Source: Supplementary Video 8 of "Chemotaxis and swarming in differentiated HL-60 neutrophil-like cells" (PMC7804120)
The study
The authors differentiate the human leukaemia line HL-60 into neutrophil-like cells (dHL-60) and compare their movement with that of primary human neutrophils, in tapered microchannels and on glass patterned with clusters of zymosan particles.

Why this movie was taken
It is the drug-treated part of a test of the lipid signal LTB4. The cells (DMSO-differentiated, according to the matching figure) were kept in MK-886, an inhibitor of LTB4 synthesis (400 nM), for at least 30 min, then loaded at 2.5 million cells/mL on a fibronectin-coated slide with zymosan spots stated to be 140 µm across. Blue is Hoechst, marking nuclei. Single panel. The caption says a broken red circle marks one spot; it is not visible in the first and last frames. The authors add text labels to some frames. The printed clock runs from 00:00:00 to 02:55:00 h; the caption gives 1 min between frames, but the file holds only about 46 distinct images. Scale bar 50 µm.

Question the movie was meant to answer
How do dHL-60 cells distribute and move around a zymosan spot over time when LTB4 synthesis is inhibited?

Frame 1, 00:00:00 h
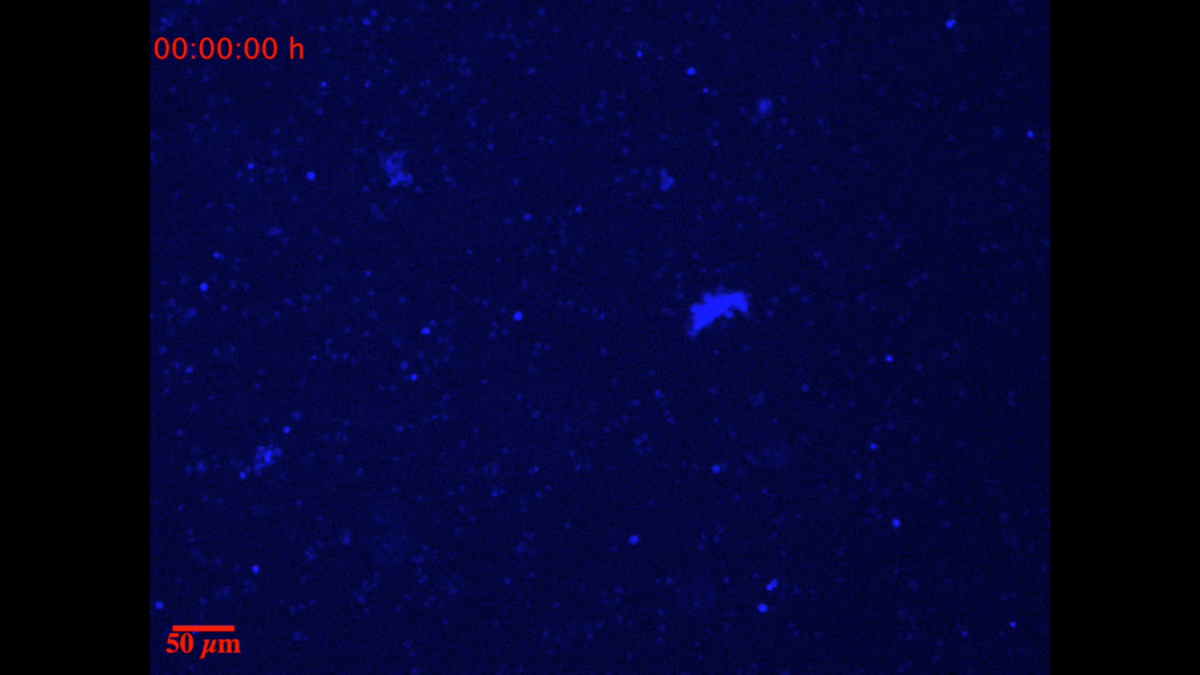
The system is a population of neutrophil-like dHL-60 cells on fibronectin, to which they can attach through integrins, facing clusters of zymosan, the yeast cell-wall particle. Neutrophils normally recognise zymosan through receptors such as Dectin-1 and complement receptor 3, then engulf it and release arachidonic acid. 5-lipoxygenase, helped by its partner FLAP, begins converting that lipid to LTB4. LTB4 acts on BLT1 receptors of neighbours, which migrate in and release more, so a few early contacts can recruit a swarm. MK-886 binds FLAP and should break this relay, while leaving direct contact with zymosan and other attractants possible. The experiment therefore asks how much gathering survives without new LTB4.

At the start the cells show no obvious swarm: Hoechst-marked nuclei lie scattered across the field, a few bright and many faint, perhaps because they differ in dye uptake or focus. The exception is one dense, irregular patch about 50 µm long, with a few smaller, dimmer clumps elsewhere. The patch may be nuclei already packed together, or zymosan or debris holding dye; it is much smaller than the stated 140 µm spot, whose outline cannot be seen. One still image cannot show whether any cell is migrating.

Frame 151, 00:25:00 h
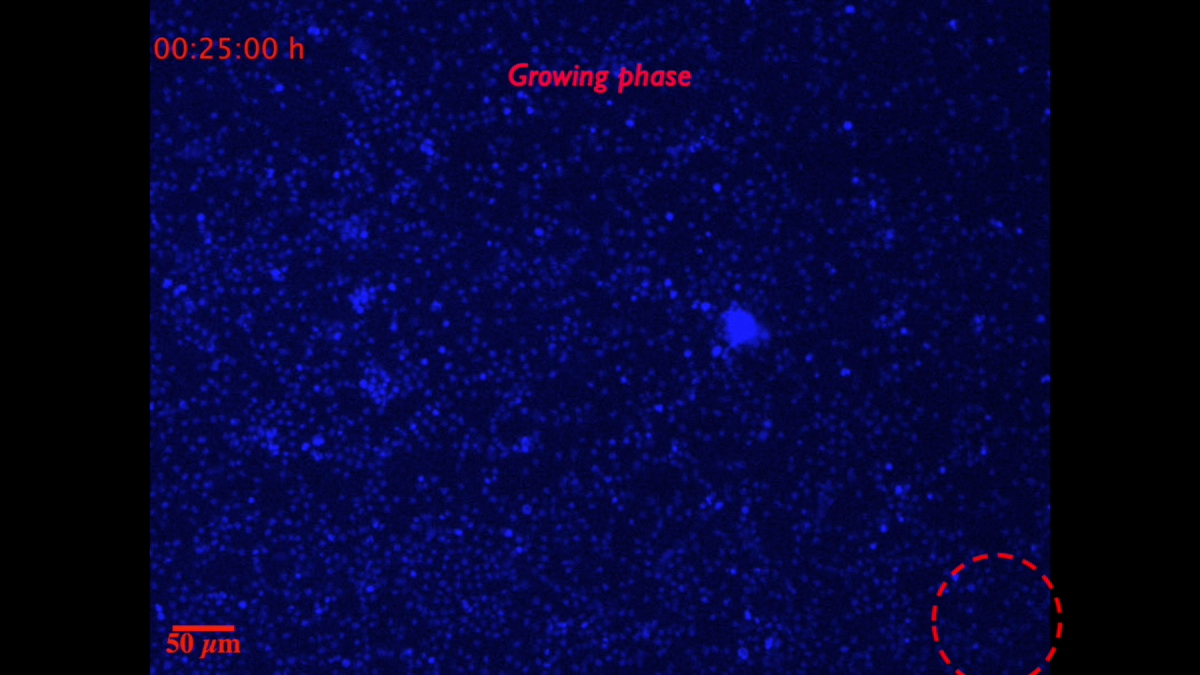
The dHL-60 cells have become far more visible across the fibronectin, yet they are not gathering on the zymosan spot the authors now circle. Nuclei brighten and multiply steadily over 25 min, much too fast for division. Probably cells are settling into focus while Hoechst enters and binds their DNA, so the rising count alone is not evidence of recruitment. Although the authors call this the growing phase from 15 min, nuclei inside the circle are only about as closely spaced as those just outside it. They are dimmer than in the most crowded region but almost as dense, so a shortage of cells nearby is unlikely to explain the lack of gathering; a relay weakened by MK-886 fits, as would an early stage before it starts. By the scale bar the drawn circle is only about 105 µm across, not 140, so distances given here may be too short.

The dense patch lies far from the circle, so it is not this spot. It rounds up and shifts roughly 25 µm, mostly after 10 min, suggesting a loosely held aggregate that cells are pulling together. Some small clumps elsewhere loosen while others appear, perhaps by cell–cell adhesion, but one among the crowded cells keeps almost the same place. Bright nuclei change places, but the 5-min steps are too long to follow individual paths.

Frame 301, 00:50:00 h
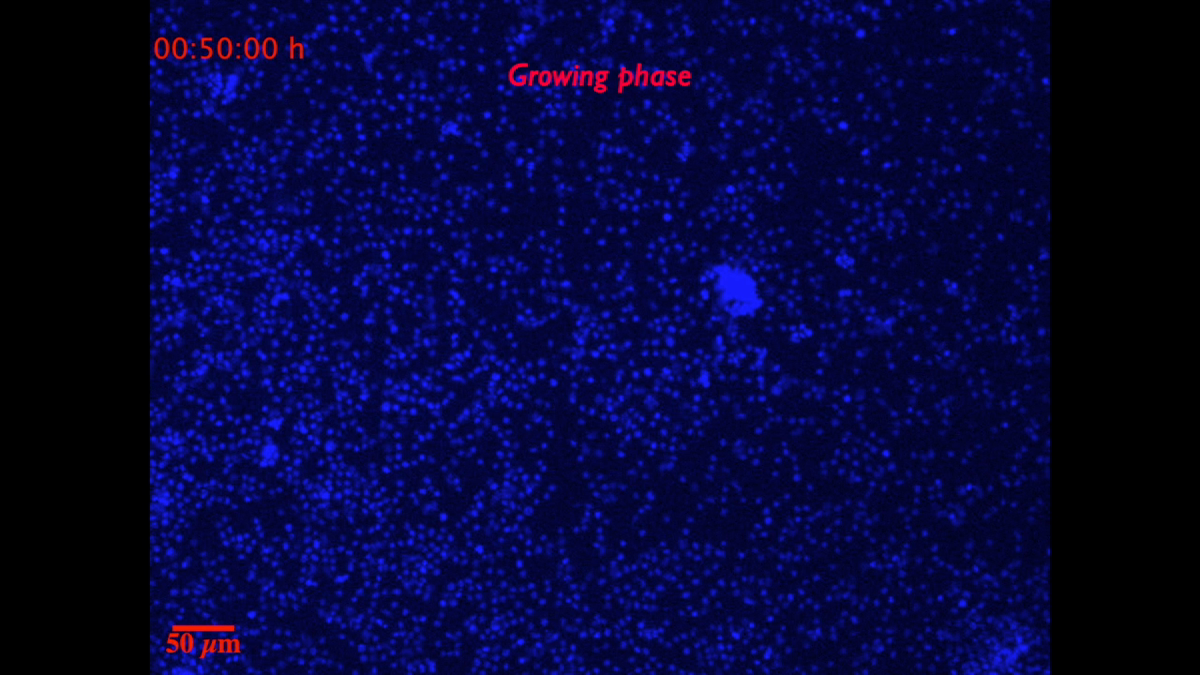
The dHL-60 cells now begin to gather on the zymosan spot, so MK-886 has not abolished accumulation there. At 30 min the circled area is still no denser than its surroundings. By 35 min a small clump of nuclei sits in its lower part, and this persists in place and becomes a loose patch roughly 50 µm wide by 50 min. The lack of gathering noted at 25 min was therefore a delay, not a failure. Cells probably crawl onto the particles by chance, bind and stay, with help from residual LTB4 or other attractants such as CXCL8. A drifting aggregate that stuck there could have seeded it.

The number of visible nuclei across the field has almost levelled off, so settling is largely over. Hoechst signal inside the circle nearly triples from 30 to 50 min while that just outside rises only slightly, so this is local accumulation rather than general brightening.

The denser central aggregate, outside the circle, moves about 35 µm, mostly from 30 to 45 min, and elongates with a ragged, nucleus-studded edge, consistent with joined cells being pulled or carried together. Most smaller clumps form and disperse, suggesting weak contacts, but one among the crowded cells has stayed within about 15 µm since the start, perhaps held by unseen particles.

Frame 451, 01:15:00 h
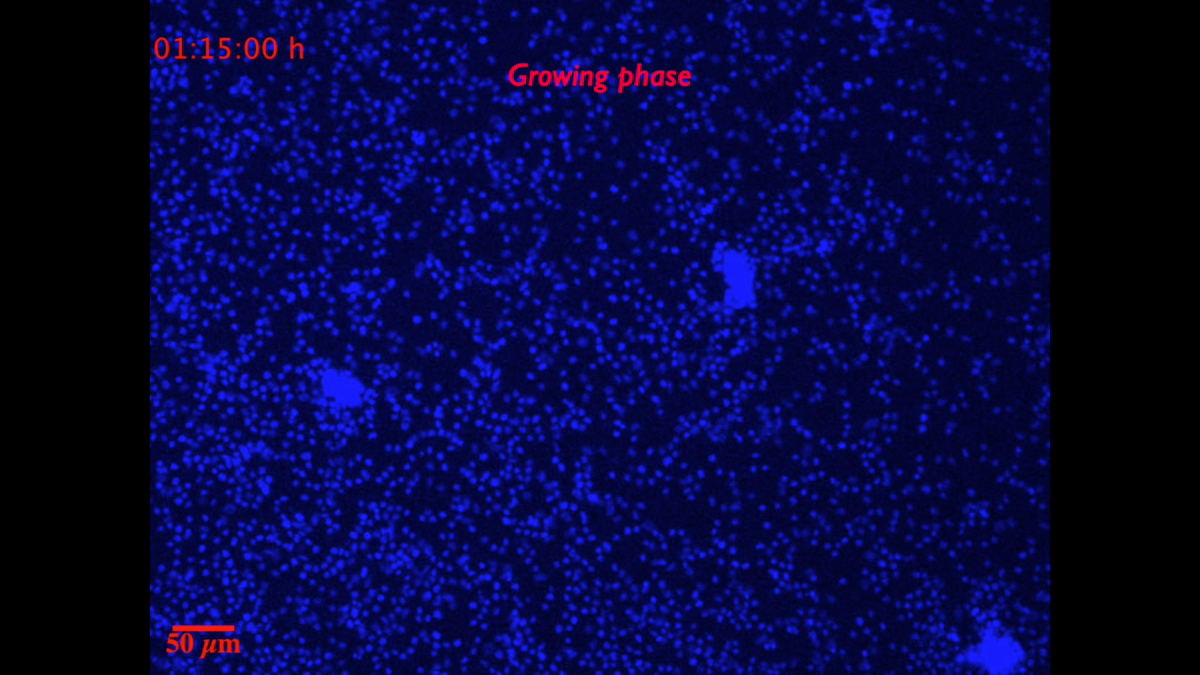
The dHL-60 cells now build compact clusters at fixed sites, so blocking FLAP with MK-886 has not prevented local, apparently self-reinforcing gathering. At the zymosan spot near the field edge, the loose patch condenses between 50 and 65 min into a dense core about 40 µm wide, with scattered nuclei around it. A second focus arises among the crowded cells: none is evident at 60 min, a small clump sits there at 65 min, and by 75 min it is roughly 35–40 µm across without moving. Ten minutes is too fast for division, so cells must be arriving, probably drawn by residual LTB4 or other attractants and held by adhesion, perhaps to unseen zymosan.

The central aggregate stretches but now stays within about 10 µm, suggesting firmer anchorage. The small clumps elsewhere mostly loosen, so contact alone does not sustain a cluster. Most cells remain dispersed, so recruitment appears local; without an untreated control here, the inhibitor's effect cannot be measured.

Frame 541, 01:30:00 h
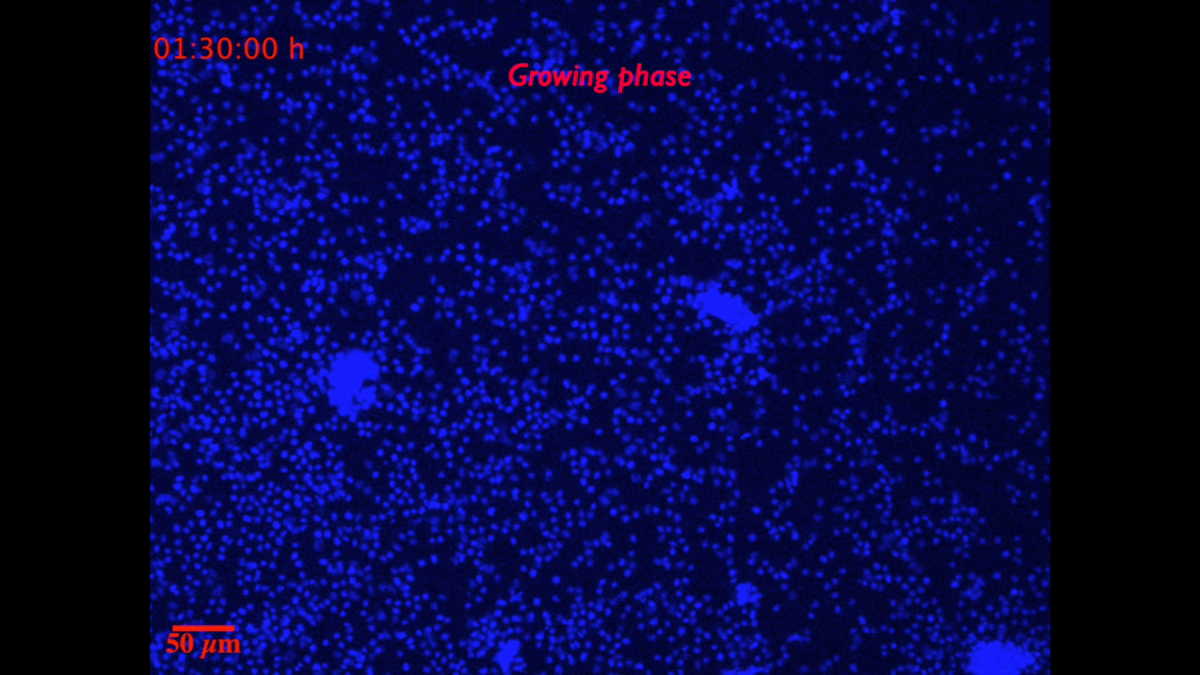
The dHL-60 cells keep enlarging the second focus, so local gathering continues with FLAP blocked. This compact mass grows from about 35–40 µm across to roughly 40 by 55 µm, mostly after 80 min, too fast for division. Arriving cells probably adhere to those already packed there, drawn by residual LTB4 or other attractants, though chance collisions could contribute. Between 85 and 90 min the mass also reorients, shifts about 20 µm and becomes notched, so it is not as fixed as my last note implied.

The central aggregate shows no clear growth but turns and drifts about 25 µm, which weakens my suggestion of firmer anchorage; its cells may be pulling unevenly on fibronectin, or fluid may be moving it. At the zymosan spot the dense core persists, but its size fluctuates and the field edge cuts it, so further growth is uncertain. Two small clumps now persist among the lower cells, possibly new foci. Most cells remain dispersed, with no cleared zone around the clusters, so recruitment still looks limited and local.

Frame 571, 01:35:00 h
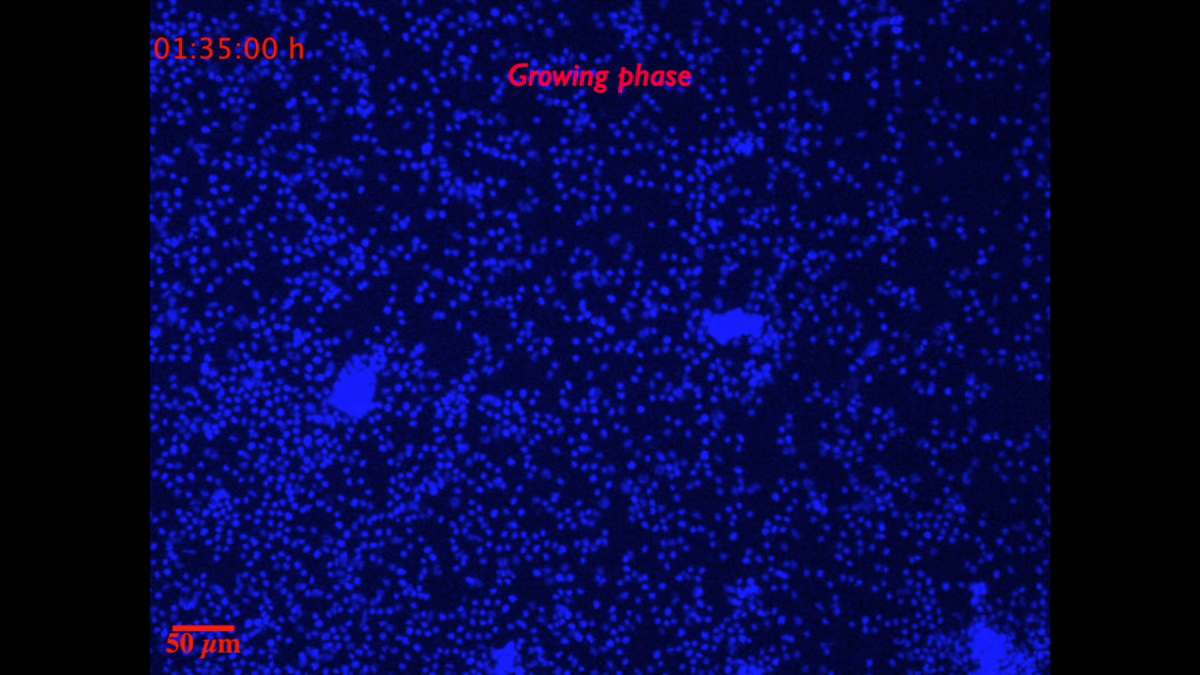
The dHL-60 cells now rearrange their two large clusters away from the spot while those at the zymosan spot still accumulate, so gathering with FLAP blocked is dynamic and uneven rather than steadily cumulative everywhere. In the second focus, the notch closes and the mass becomes a compact teardrop, about 35–40 by 50 µm, with loose nuclei at its narrow end and no clear gain in area. Packed cells have probably tightened their contacts while others join or leave there. The central aggregate turns again and moves about 15 µm without clear growth. The clusters move differently while two small lower clumps stay almost in place, which argues against simple stage drift and favours uneven pulling by cells, though local flow remains possible.

At the zymosan spot, the dense core narrows but reaches farther into the field, more separate nuclei surround it and a small clump appears just inward. Hoechst signal in the spot rises by about 15% while that around it barely changes, so cells are probably arriving rather than only loosening from the core, although part of the core could have moved in from beyond the field edge. Elsewhere, other small clumps appear or vanish, consistent with weak, reversible adhesion, and most cells remain dispersed.

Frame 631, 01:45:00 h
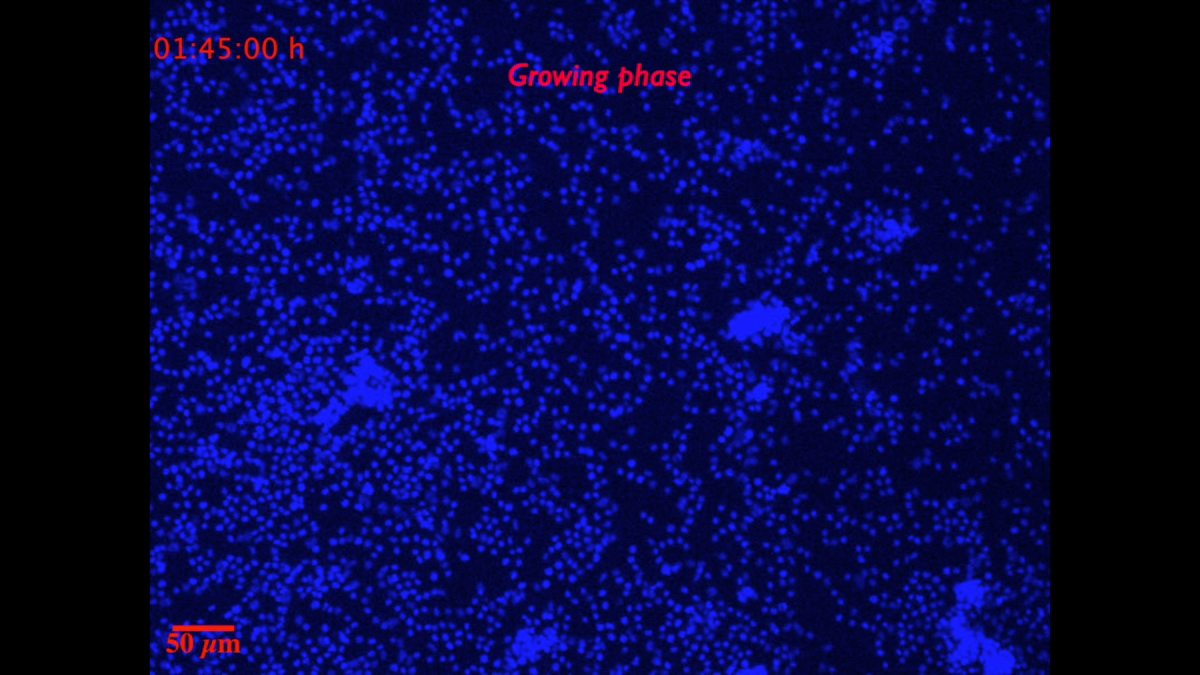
The dHL-60 cells now loosen their largest cluster while new gathering continues elsewhere, so accumulation with FLAP blocked still looks local and reversible. The second focus stays compact until 01:40, then within 5 min becomes a looser body of separately visible nuclei, with an arm reaching about 30 µm into the crowded cells beside it. Packed cells have probably crawled outward or broken contacts while neighbours joined the arm; the cluster may also have flattened.

At the zymosan spot, the cells add mass: the small inward clump thickens and the core elongates into lobes, forming a chain at least 75 µm long. A loose group among the sparser cells above the central aggregate enlarges in place to about 40 µm, mostly after 01:40, consistent with attraction to a fixed source. The central aggregate drifts about 20 µm without clear growth. One lower clump spreads and moves roughly 25–30 µm, so it is not stationary as I suggested. Most cells still remain dispersed.

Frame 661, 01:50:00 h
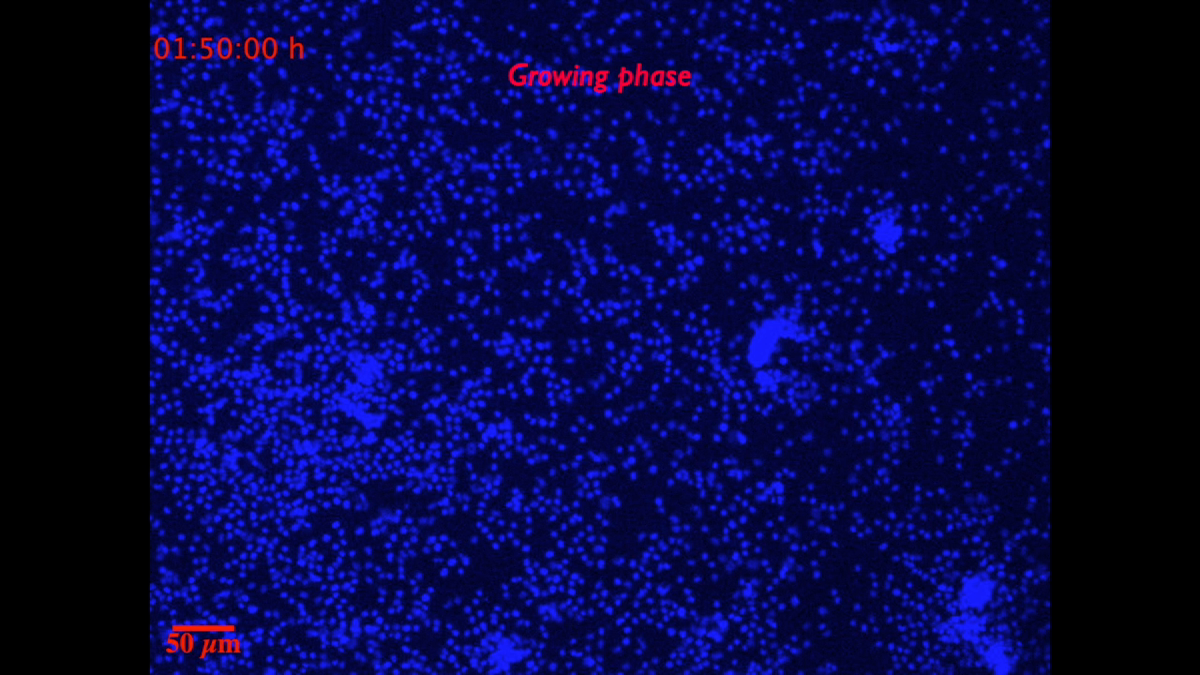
The dHL-60 cells now disband their second focus while tightening other clusters, so with FLAP blocked, gathering does not commit cells to a lasting swarm. In 5 min the bright body and its arm give way to two loose clumps among separate nuclei. The surrounding crowd remains, so cells have probably broken contacts and crawled out locally; the arm was therefore more likely part of this break-up than new recruitment. Weak adhesion or a fading attractant could explain it, though cells spreading from a pile into a single layer would look similar.

The group above the central aggregate does the reverse, condensing in place into a compact core about 25 by 35 µm. At the zymosan spot, the inward clump becomes denser while the middle of the chain loosens, suggesting redistribution more than clear growth. The central aggregate turns more upright and shifts roughly 20 µm, and the small clump below now lies almost against it, a possible merger. Most cells remain dispersed.

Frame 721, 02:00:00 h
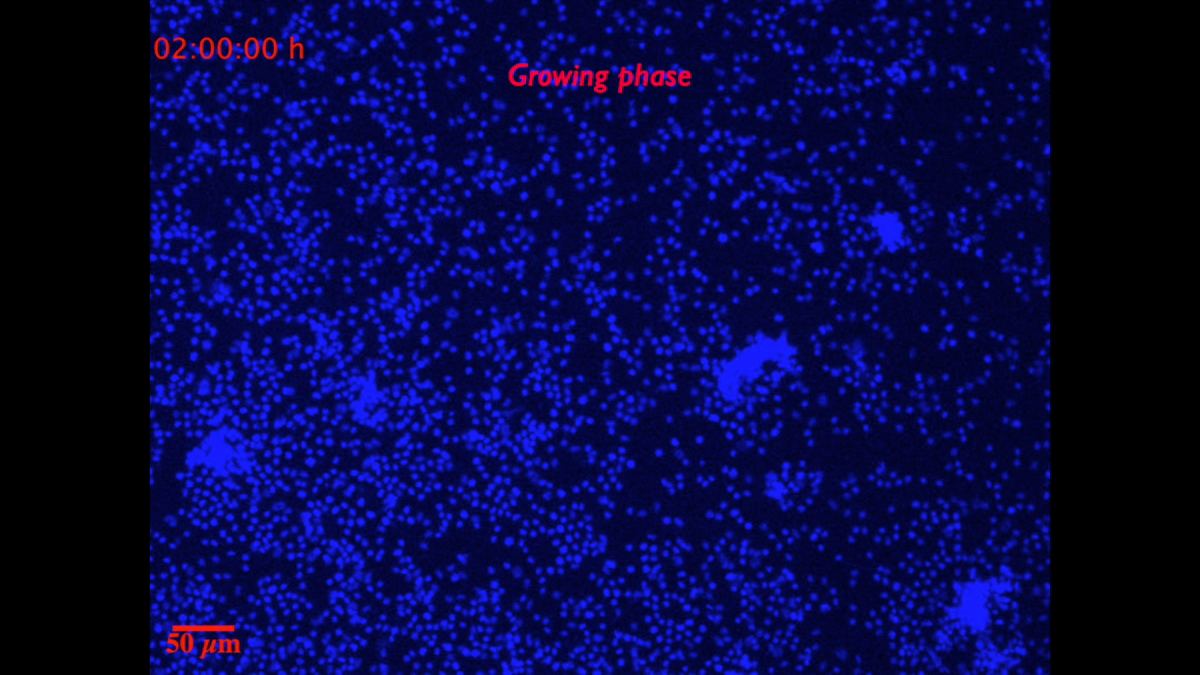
The dHL-60 cells now start a large new focus within the crowded region, so even with FLAP blocked, local gathering can restart quickly. No compact mass is evident there at 01:50, a small clump appears by 01:55, and a dense body about 50 by 40 µm occupies nearly the same place by 02:00. Neighbouring cells have probably crawled in and adhered, guided by residual LTB4 or another attractant. It lies about 125 µm from the dwindling second focus, whose two remnants now form one small clump, so "disband" in my last note was too final.

At the zymosan spot, the inward clump becomes the main core, about 40 µm wide with a short arm, while the clump at the field edge loosens, again suggesting redistribution. The central aggregate lengthens from roughly 50 to 70 µm as the clump beneath it ceases to be separate, supporting a merger, although stretching may contribute. The lowest clump, outside the circled spot, disperses. Most cells remain scattered.

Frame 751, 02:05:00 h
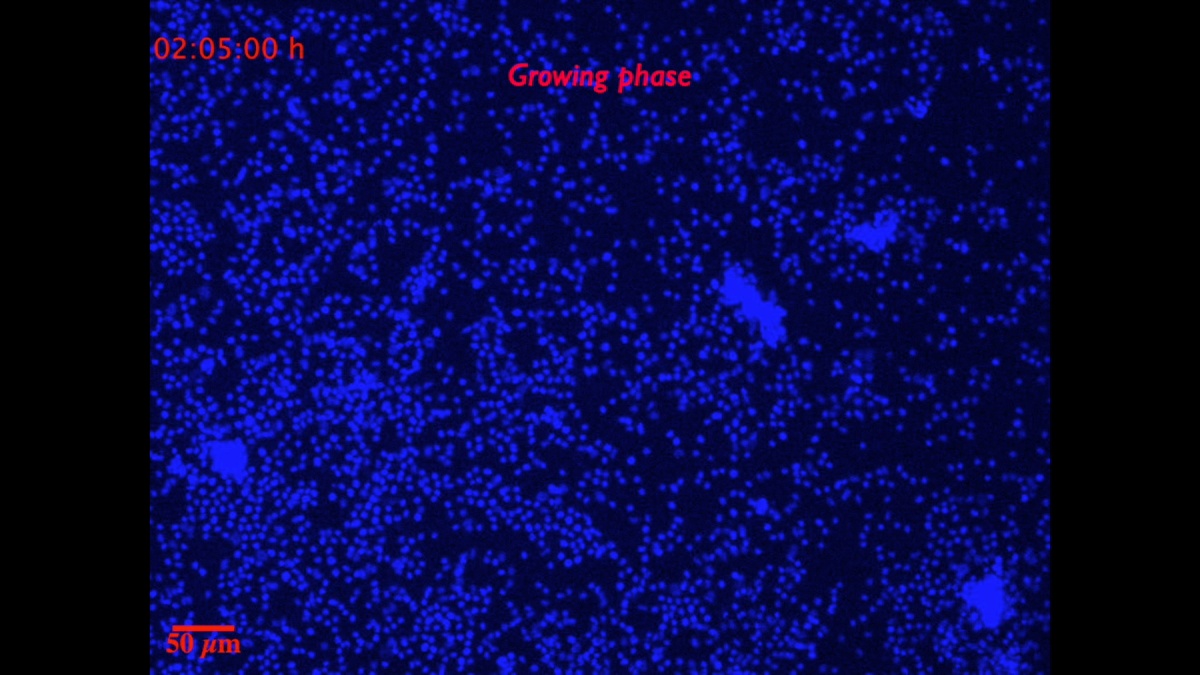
The dHL-60 cells now tighten their existing clusters rather than add to them, so with FLAP blocked the quick restart near 02:00 has not kept growing. The new focus in the crowded region shrinks from about 50 by 40 µm to a compact core just over 30 µm across, with a small clump beside it. Its cells have probably pulled closer or stacked while outer cells came loose; the remnant of the second focus nearby loosens further. At the zymosan spot the core draws in its arm and rounds up, without clear growth.

The central aggregate makes its largest move yet: it shifts about 50 µm, straightens and turns by roughly a right angle, keeping its 70 µm length. The other clusters shift much less, so stage drift cannot explain this. At about 10 µm/min, near typical neutrophil crawling speed, its cells could be towing it, but a weakly attached mass pushed by fluid would look similar. Most cells remain dispersed.

